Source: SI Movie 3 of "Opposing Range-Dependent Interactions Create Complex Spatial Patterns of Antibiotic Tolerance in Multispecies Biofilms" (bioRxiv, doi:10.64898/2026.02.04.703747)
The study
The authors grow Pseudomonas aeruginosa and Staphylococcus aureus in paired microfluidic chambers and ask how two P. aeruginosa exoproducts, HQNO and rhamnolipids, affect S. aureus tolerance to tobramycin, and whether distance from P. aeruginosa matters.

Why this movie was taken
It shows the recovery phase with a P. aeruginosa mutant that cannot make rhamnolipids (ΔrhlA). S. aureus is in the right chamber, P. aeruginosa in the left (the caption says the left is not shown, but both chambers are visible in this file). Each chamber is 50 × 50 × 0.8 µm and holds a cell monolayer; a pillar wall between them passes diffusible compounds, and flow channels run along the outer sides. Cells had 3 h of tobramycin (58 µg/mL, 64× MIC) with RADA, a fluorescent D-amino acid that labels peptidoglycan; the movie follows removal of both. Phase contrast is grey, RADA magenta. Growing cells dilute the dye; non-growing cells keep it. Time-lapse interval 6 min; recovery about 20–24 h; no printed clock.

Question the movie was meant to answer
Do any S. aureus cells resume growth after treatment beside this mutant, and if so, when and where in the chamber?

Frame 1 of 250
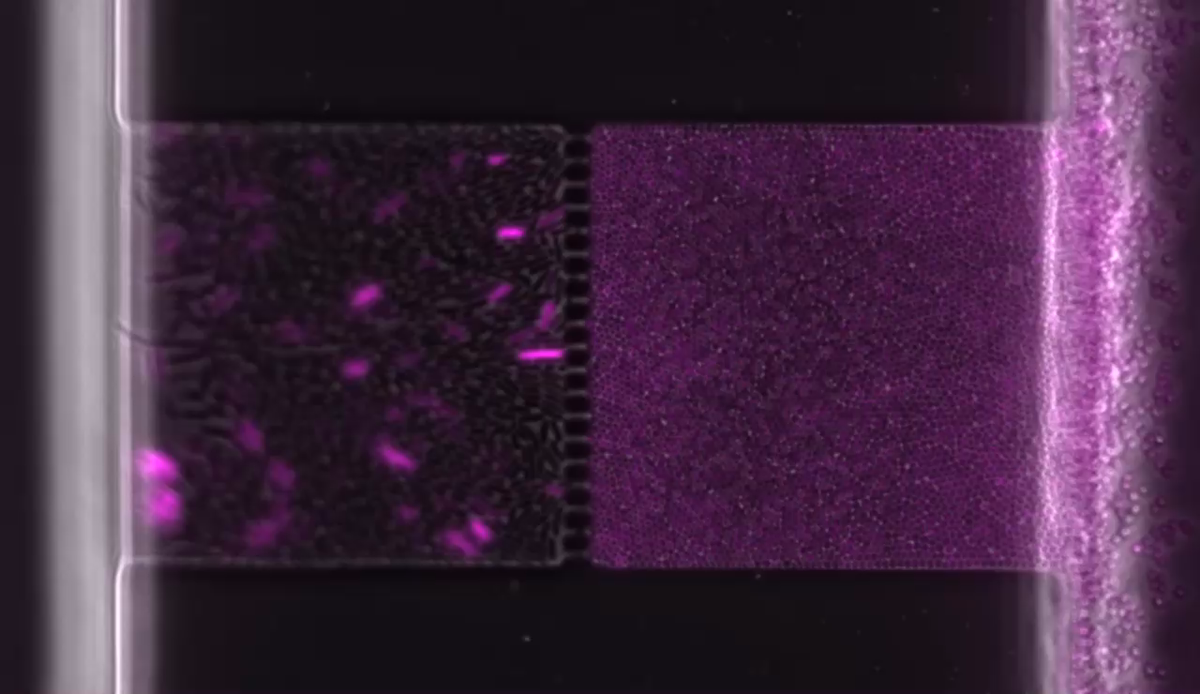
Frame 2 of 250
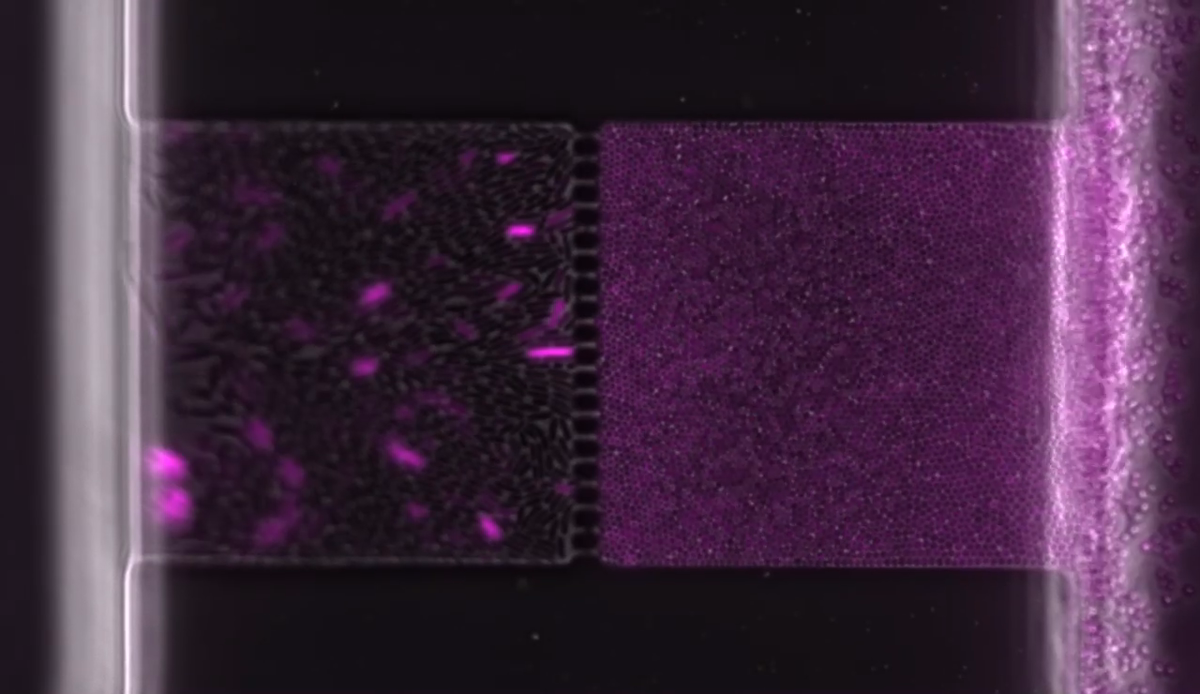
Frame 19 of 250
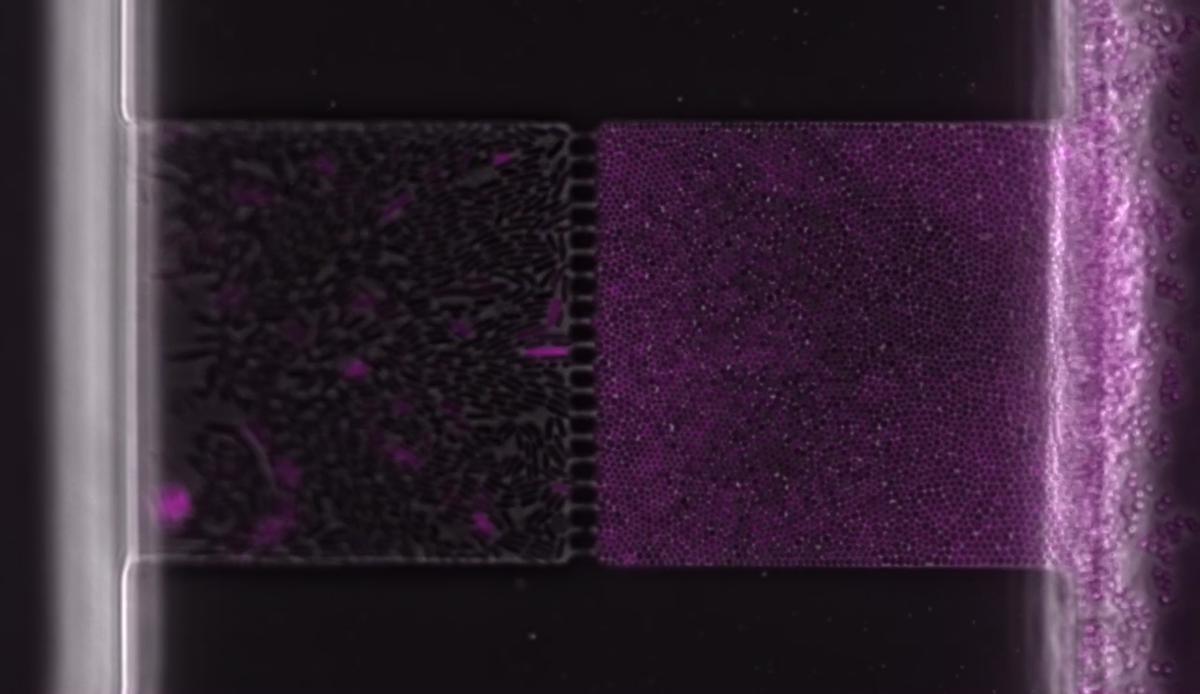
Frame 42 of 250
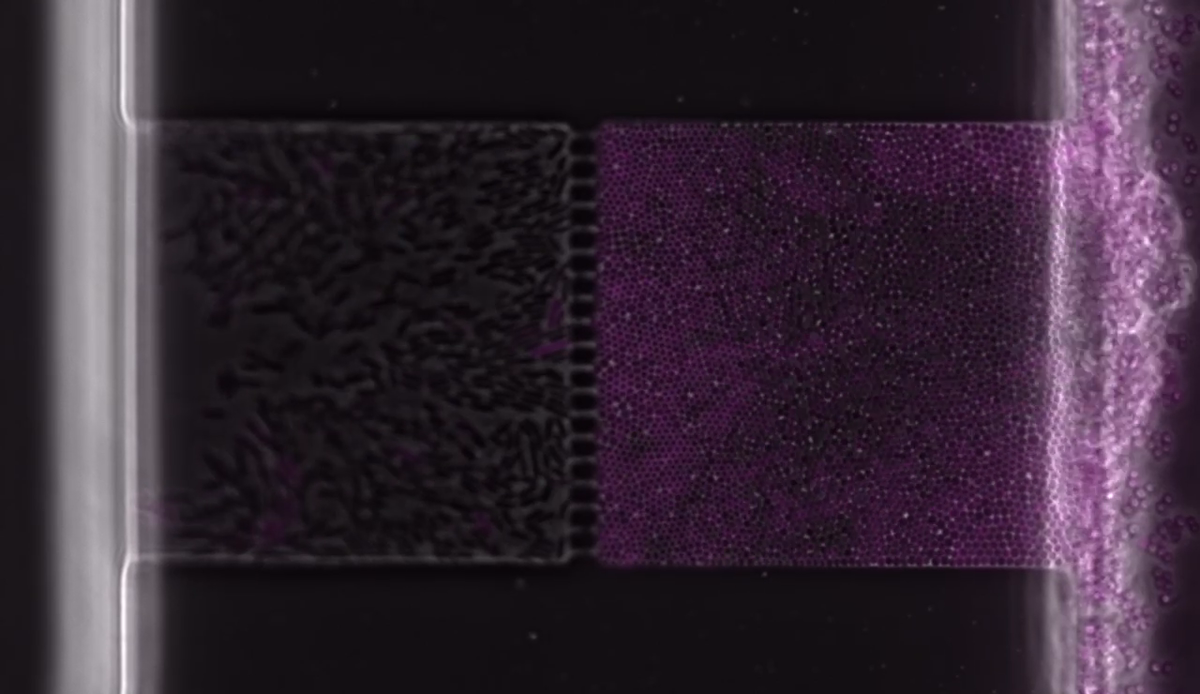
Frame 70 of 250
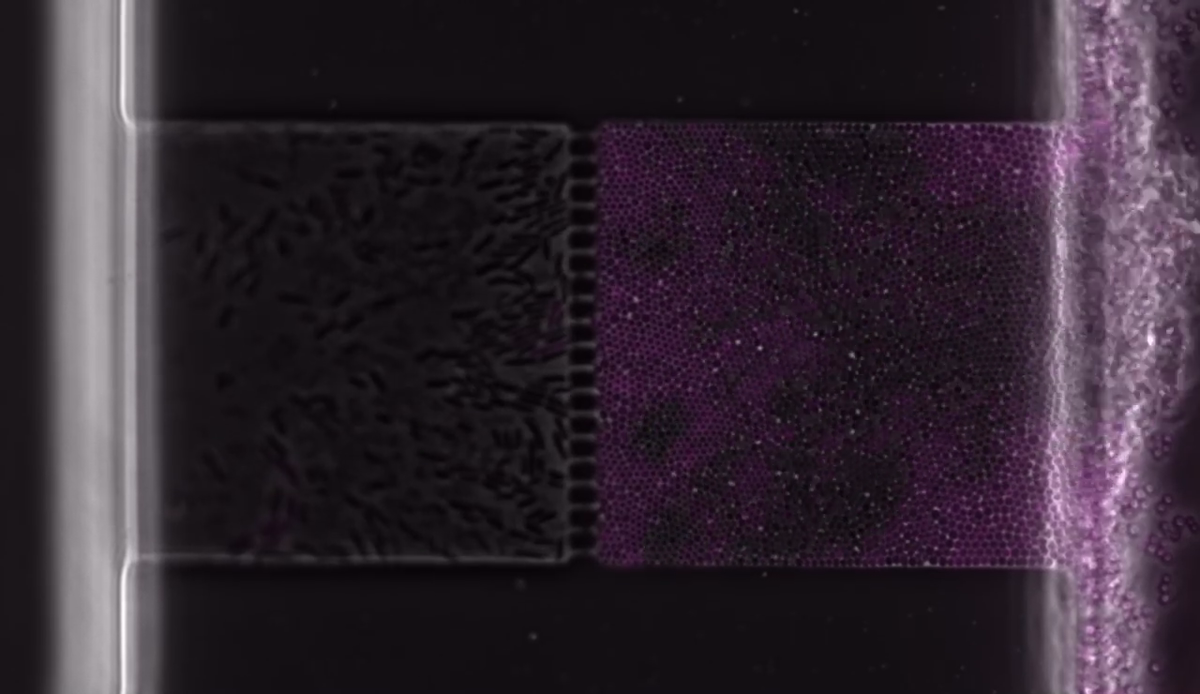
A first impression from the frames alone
Isolated cocci in fresh flow appear not to regrow while the packed monolayer does. Seen: single and paired RADA-labelled cocci beyond the biomass edge hold nearly the same places for roughly 7-8 h without obvious microcolonies, until spreading biomass covers or removes them. Over the same period the packed chamber cocci expand and form clones. Inference: these cells have the best medium supply but the least exposure to P. aeruginosa products or crowding, so poor nutrient supply alone is unlikely to explain who recovers. They could act as an unplanned internal control for protection by HQNO or by density. Caveats: there are few cells, they lie at the frame edge, and they are partly out of focus.

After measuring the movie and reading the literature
Stray channel cocci stay arrested, as distance predicts
A few dozen S. aureus cells stuck in the flow channel showed no visible growth for up to eight hours after the antibiotic, but they are too few and too far from P. aeruginosa for any regrowth to be expected from the paper's own curves, so they cannot act as a control for what protects the others.

What was not tested comes first: no viability stain, no measured HQNO in the channel, and no isolated cells close to P. aeruginosa. The cause of arrest is therefore inferred.

The cells are real. Along the right edge of the ΔrhlA movie, pairs and small groups of RADA-labelled cocci sit outside the stacked biomass. I marked 42. None formed a visible microcolony while in view. The 20 upper cells are disturbed from about frame 38. Of the 22 lower ones, 22 still match in place at frames 39-43 and 12 at 76-80; the rest look lost or shuffled. Of 14 cells readable throughout, none halved its dye. The record ends when a clump slides over at frames 81-86 and leaves dark cells behind. So '7-8 h in place' holds for about half of the lower group.

The first reader contrasts these with a packed monolayer that regrows. But few packed cells regrow: about 2% in the protected zone with wild type, and a median near 0.024 per ΔrhlA chamber. With one common background, channel cells keep 0.63 of their dye at frame 80 and packed cells in the two mouth corners 0.62 and 0.64; they also hold position alike. Against a broader claim, those corners are 2 of 8 mouth strips. The other six move, and most lose more dye. Clones pushed out from the interior would explain this, as the paper describes, but I did not trace each strip.

Distance and numbers are decisive. The cells lie about 61-66 µm from the pillars. Figure 2B puts ΔrhlA regrowth at its detection limit by 45 µm, and modelled HQNO is near zero at 50 µm. Even at the average chamber probability, zero of 42 would occur 36% of the time. The cells cannot separate HQNO, density and nutrients, because all three change together at the channel.

The paper has stronger controls: growth rate not significantly different along the chamber (Fig S7), a drug gradient without effect (Fig S9), and survival in only 3 of 68 chambers without P. aeruginosa (Fig S3). The last says that packing alone was not protective in most chambers.

The matching has a limit: it detects movement, and in the wild-type movie it separates clones from arrested cells at frame 40 (0.64 against 0.85) but hardly at frame 60. Neither of the other 2 movies has a comparable population. HQNO protection is known from batch culture and wounds. What remains new is one small, expected null.

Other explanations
(a) Too few cells to tell anything: at the median chamber probability 0.024, zero of 42 occurs 36% of the time, at the peak 0.05 12%; for the 22 best-followed cells 59% and 32%. This limitation holds whatever the cause (about 95%). (b) Density needed as a partner of HQNO: not tested. Packed cells without P. aeruginosa fail to regrow in 65 of 68 chambers, so packing alone is not sufficient in most chambers; about 5%. (c) Shear or attachment to the channel floor blocks growth: not tested, since the dark cells deposited from frame 87 turn over too fast to score; about 7%. (d) Division with daughters washed away: 0 of 14 halved its dye, but a protected old wall hemisphere or late single division is not ruled out; about 5%. (e) Pure imaging artefact: frames differ throughout and drift is small; about 1%.

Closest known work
Nearest: the source preprint 10.64898/2026.02.04.703747 (opened): same movie, survival lost far from P. aeruginosa; left as new is only that 42 cells outside its analysed area also did not visibly grow. PMC9907066 (opened, passages): HQNO and intact spatial structure raise S. aureus tobramycin tolerance in wounds; bulk counts, no flow. PMC5720819 (opened, passages): HQNO protects, rhamnolipids sensitise, in batch culture; no space. PMC11619438 (not opened): aminoglycoside inoculum effect, only a lead for the density reading.

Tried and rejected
First corner boxes were misplaced: the lower one fell on static wall outside the chamber, the upper one missed the corner; redone in checks. My earlier draft compared dye with different backgrounds (0.80 channel, 0.62 corner), which looked like a difference; with one background both are 0.62-0.64. 'Last match' tracking to frame 99 rejected, as chance matches exceed 0.7 under covering biomass. Memory error in a check. Blob counts after frame 84 measure deposited cells. Thresholded founder counts of 10-15 regions undercount merged clones. WT clone control separates clones from arrested cells at frame 40 but poorly by frame 60.

